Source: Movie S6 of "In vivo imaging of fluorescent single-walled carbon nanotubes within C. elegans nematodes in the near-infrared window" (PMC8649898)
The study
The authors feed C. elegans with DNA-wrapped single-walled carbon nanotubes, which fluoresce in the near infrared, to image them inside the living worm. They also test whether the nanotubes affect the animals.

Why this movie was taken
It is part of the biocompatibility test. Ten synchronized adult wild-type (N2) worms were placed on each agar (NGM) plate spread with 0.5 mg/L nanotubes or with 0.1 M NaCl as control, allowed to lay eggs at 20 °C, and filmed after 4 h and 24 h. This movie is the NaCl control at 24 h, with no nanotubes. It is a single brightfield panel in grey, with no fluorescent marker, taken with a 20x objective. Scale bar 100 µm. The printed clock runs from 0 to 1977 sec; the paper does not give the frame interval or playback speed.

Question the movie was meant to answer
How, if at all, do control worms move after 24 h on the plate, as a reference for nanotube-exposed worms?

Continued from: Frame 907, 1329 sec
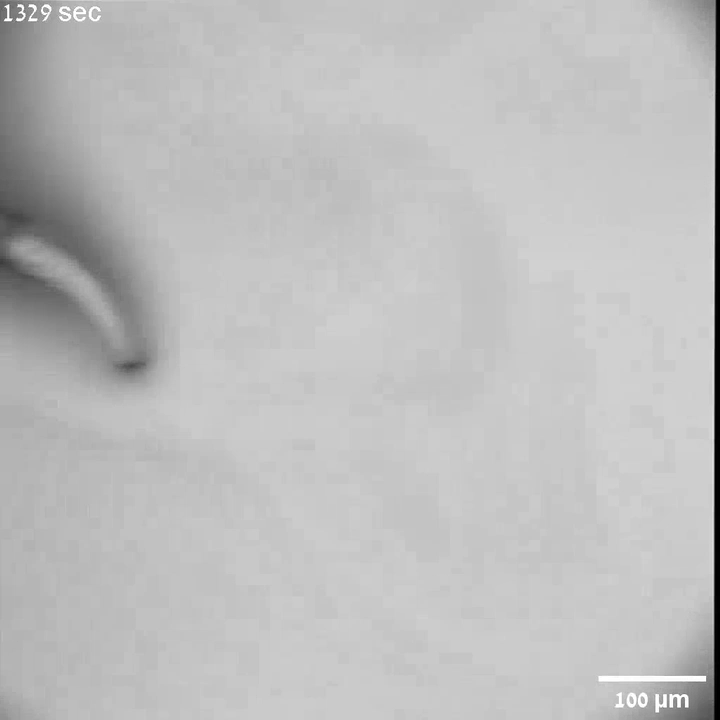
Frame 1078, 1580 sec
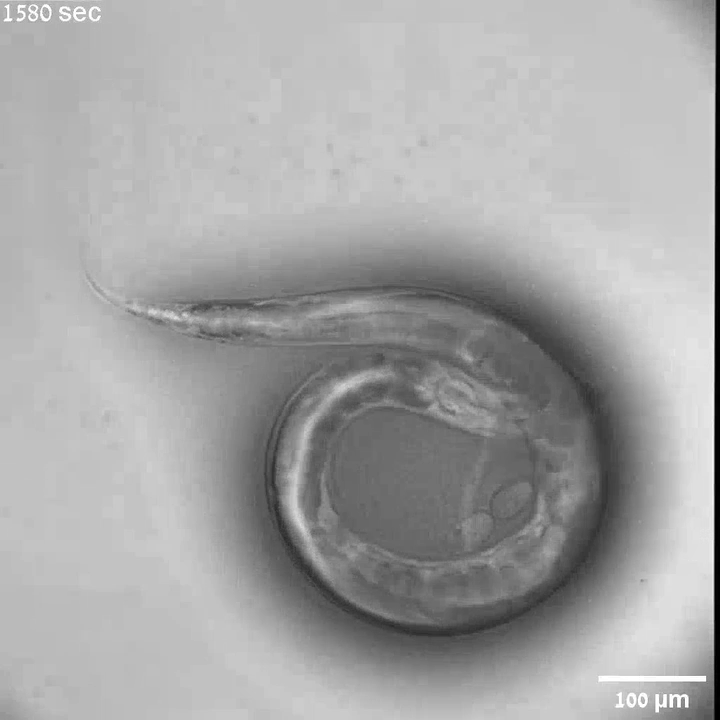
The worm reverses and closes an omega loop, crawls out of it, reverses again, and finally coils. The pharynx and terminal bulb are clear at 1369 s, and the intestine starts about 170 µm from the tip. Between 1383 and 1409 s that junction retreats roughly 280 µm over a still field. The head then curls to the egg side, and by 1435–1457 s it has met the hind body and slid past it. Up to 1497 s the worm crawls forward, the hairpin passing from the gonad toward the hind body as the tail is drawn in. From 1497 to 1554 s the gonad slides back by about 200 µm and the tail pushes out again, a second reversal. The head then curls ventrally once more, and by 1580 s the bulb lies against the hind trunk.

This is the reversal-then-ventral-turn sequence twice in a row, as in local search in other work, where omega turns typically follow reversals (PMC8570696). Ventral muscle drive probably returns with each turn, so the hairpin is remade and moved rather than simply held.

Two eggs lie in the hollow of the loops, which supports their being held by liquid film and these bends being ventral. A slender body inside the loop bends and straightens repeatedly, probably a live larva. No egg expulsion is visible.

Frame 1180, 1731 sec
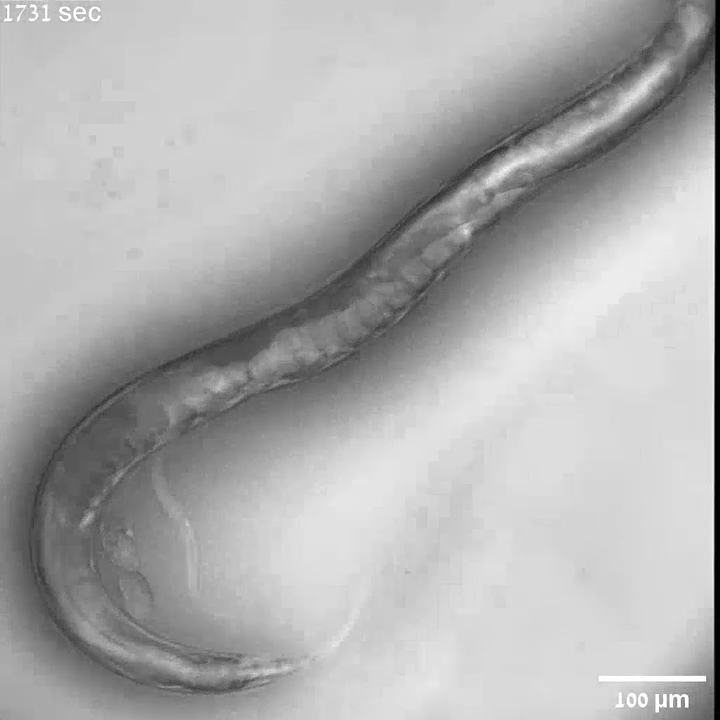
The worm escapes its coil head first, backs up briefly, then unwinds into forward crawling. From 1585 s the head crosses over the hind trunk and pulls the anterior clear. Between 1629 and 1656 s the head retracts while the tail extends outward and the gonad slides back around the bend, a reversal that field movement could not mimic. Drive has probably switched from the AVB/B-type to the AVA/A-type circuit and back. The head curls to the presumed dorsal side at 1665–1674 s before the worm sets off, so this reversal does not end in another ventral loop.

From 1656 s the front of the blocky gonad advances about 350 µm in 75 s, or 5 µm/s by the clock. The deep bend meanwhile shifts from those units to the hind body, as expected if stretch feedback passes it tailward.

The two eggs shift much less than the trunk sliding past them, favouring trapping by the liquid film over adhesion. The slender body beside them repeatedly bends and straightens, supporting a live larva.

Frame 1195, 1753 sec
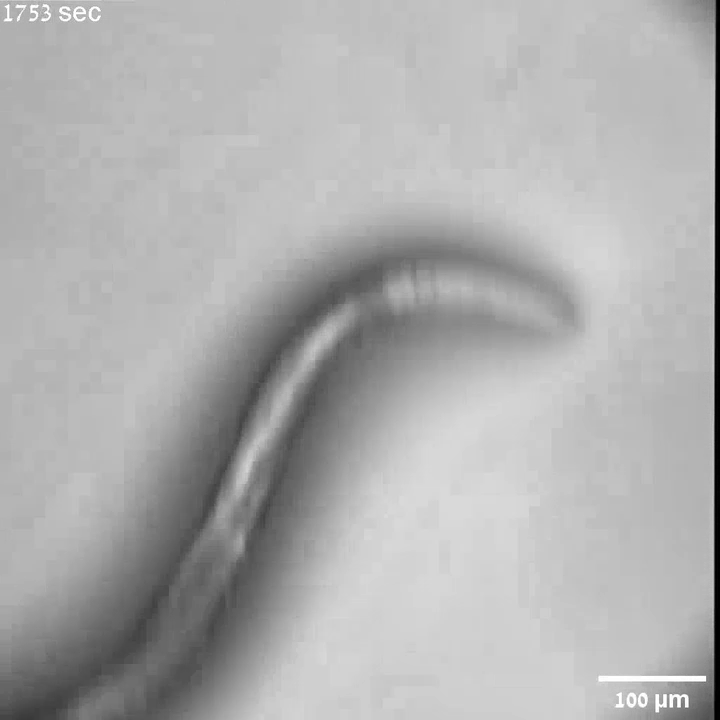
The worm continues forward crawling and is again sending alternating bends down its body. Up to 1740 s the whip-like tail is drawn into the trailing bend by tens of micrometres relative to the gonad, as expected for a towed tail. A bend opposite to the eggs' side deepens through the blocky gonad by 1749 s and appears to slip slightly tailward relative to the gonad's front end. Muscle drive has therefore probably switched to the presumed dorsal side there, supporting the view that the long hold at mid-body has ended.

By 1753 s the head is visible, curled toward the egg side while the gonad region bends the other way. This fits new ventral head steering over a continuing B-type motor rhythm, though the head was out of view while it swung. The gonad front appears to fall back about 350 µm in the last 4 s, partly across the body's line, so repositioning of the field is likelier than a reversal. The barred bulb probably marks the posterior pharynx, but defocus prevents any judgement of pumping.

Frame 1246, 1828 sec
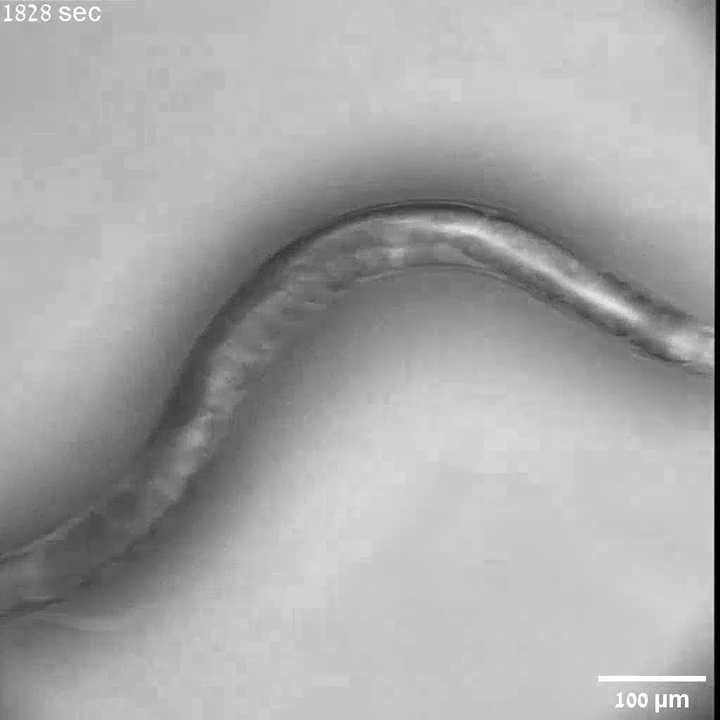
The worm pauses to steer, then crawls forward, so the bend begun at the head now travels down the body. Until 1779 s the front of the gonad hardly advances, while the head flicks toward the presumed dorsal side and by 1793 s swings back by roughly 100° into a deep curl. The bend just behind changes little, so head motor circuits are probably oscillating over a nearly idle trunk.

Then the body slides through that bend. Its apex lay over the anterior intestine at first and reaches the gonad's front by 1815 s, most of the change coming between 1779 and 1801 s. By 1828 s the hind trunk curves the opposite way. This fits B-type motor neurons handing the bend tailward by stretch feedback. The last displacement carries the whole curve sideways, so the field was probably repositioned.

The box-like units form a single row along the inner side, as oocytes do in the ventral proximal gonad arm, which supports calling these bends ventral.

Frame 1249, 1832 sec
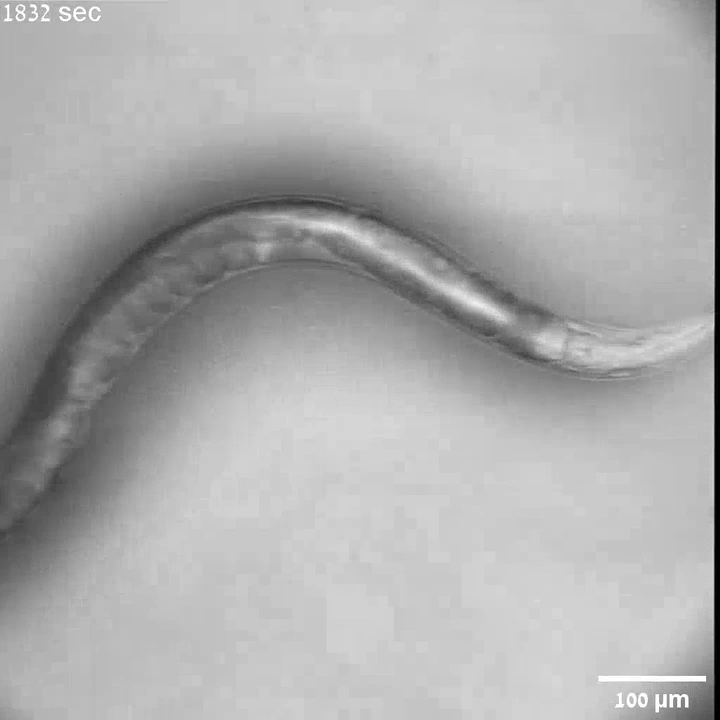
The worm holds its S-shaped crawling posture through these 4 s, with almost no progress of the wave along its body. The ventral bend's apex stays at the front of the gonad, and the anterior intestine, the gonad and the curve itself all shift together by about 125 µm. A reversal would slide the body backward through its bend, so repositioning of the field is the likelier cause, and no speed can be read.

The shift exposes the neck, where a sharp cross-boundary probably marks the rear of the pharynx. The roughly 140 µm of clear tissue ahead of it bends toward the presumed dorsal side. Because that region was out of view, the bend need not be new, but it shows dorsal muscle contracted ahead of the ventral bend, as expected for a head rhythm handing alternate bends to the trunk.

The bright intestine narrows and is displaced dorsally where the row of box-like units begins, supporting their reading as ventral proximal-gonad oocytes.

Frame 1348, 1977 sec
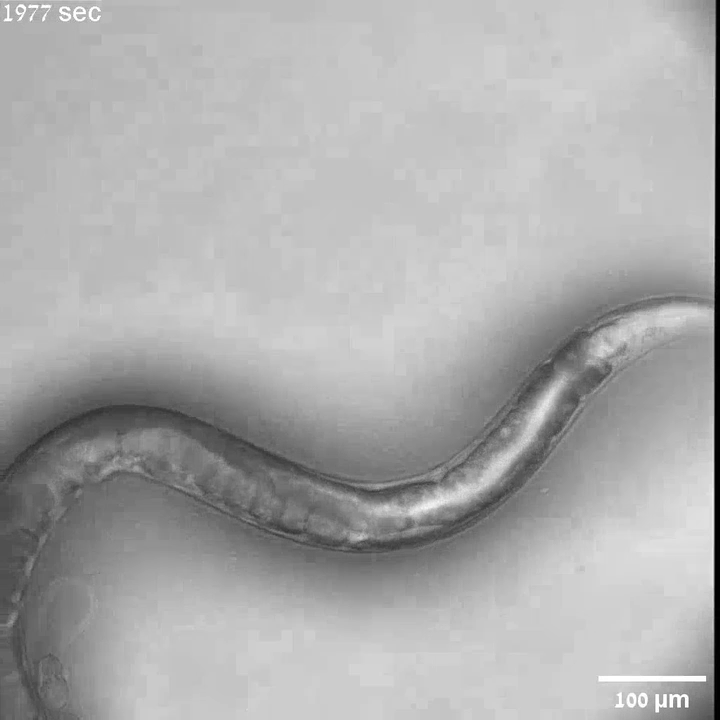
The worm backs up, with bends now travelling toward the head. The ventral bend lies at the gonad's front until about 1854 s, over the anterior intestine by 1907 s and near the pharynx–intestine junction by 1929 s. A dorsal bend follows from behind, reaching the gonad's front by about 1947 s. Field movement cannot make bends pass internal landmarks, so drive has probably switched from AVB/B-type to AVA/A-type neurons.

Measured against an egg ahead of the head, the junction retreats roughly 160 µm from 1854 to 1929 s, about 2 µm/s by the clock, then about 95 µm more by 1947 s, so the backing speeds up before it stops. If this movie shares the 80 ms frame interval stamped on the study's 4 h control movie, the whole reversal lasted about 5 s, an ordinary length rather than an unusually long one.

By 1977 s the dorsal bend remains at the gonad's front while the pharynx curls ventrally, so backing has probably stalled as head steering resumes. The field has moved, so forward crawling cannot be confirmed. Ovals beside the hind trunk are probably eggs; no laying is seen. This control worm still steers, crawls and reverses after 24 h.

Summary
The adult worm crawls by alternating dorsal and ventral muscle contraction along a pressurized body. In other work, B-type motor neurons carry bends tailward for forward movement, A-type neurons drive backing, and RIV and SMD head neurons start ventral turns. Here forward runs are broken up by repeated reversals, about eleven in all: near 61–92, 277–294, 722–744, 854–938, 1026–1043, 1131–1153, 1290–1325, 1383–1409, 1497–1554, 1629–1656 and 1854–1947 s. Six of them lead straight into a deep bend toward the egg-bearing, presumably ventral side: closed loops or coils at 110–149, 308–325, 1426–1457 and 1567–1607 s, and open turns at 942–973 and 1043–1057 s. Others end in a dorsal head curl. Forward crawling follows each turn, fastest at 1180–1211 s. The gonad's box-like units, probably oocytes, kept their order throughout. Eggs lay beside the body for long stretches, but no laying was seen.

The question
Control worms can still crawl forward, steer, coil and reverse after 24 h, so the movie answers the question partly. Forward crawling is clear at 506–551, 1180–1211 and 1656–1731 s, backing at 722–744, 854–938 and 1629–1656 s, and strong bending to both sides at 110–220 s. These show working muscle and motor circuits, with the normal order of reversal, turn and run. As a quantitative reference the movie is weak: it follows apparently one worm, often partly outside the field, which is repeatedly repositioned. Forward speeds of 5–8 µm/s, up to 25 µm/s, depend on a clock that is probably wrong. Two companion movies with the same number of frames, including the 4 h control, are stamped 80 ms per frame, about 18 times faster; at that rate 8 µm/s becomes roughly 145 µm/s, near the wild-type mean (PMC4814519), and the head cycle about 0.4 Hz. Speeds should not be compared between movies until the frame interval is settled. This movie contains no nanotube-exposed worm, so alone it cannot show whether nanotubes alter movement.

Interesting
First, all four closed loops follow a reversal and close to the same side. That fits the reversal-to-omega sequence known from other work, in which long reversals favour ventral turns (PMC3614513). I am confident of the order and the side, less so that the side is ventral, which rests on the eggs and oocyte row. Imaging AVA, RIV and SMD with the vulva in view would test it.

Second, the head kept swinging during backing (854–938 s) and while the trunk barely moved (639–661 s). In touch-evoked reversals, tyramine suppresses head movement (PMC3614513), so these spontaneous reversals may recruit less of it, or the head rhythm may be gated separately. I am moderately confident of the behaviour and unsure of the cause; tracking head curvature in tyramine-deficient worms would help.

Third, eggs slipped along the flank, headward during backing and tailward during advance (845–1109 s), and moved less than the trunk at 123–158 and 1656–1731 s. The flank was bare at 312–334 s, yet two eggs lay there by 674 s, so they were laid or picked up out of view. The liquid film may carry progeny and blur where eggs were laid. Marked eggs on drier and wetter agar, with continuous vulval imaging, would separate these.

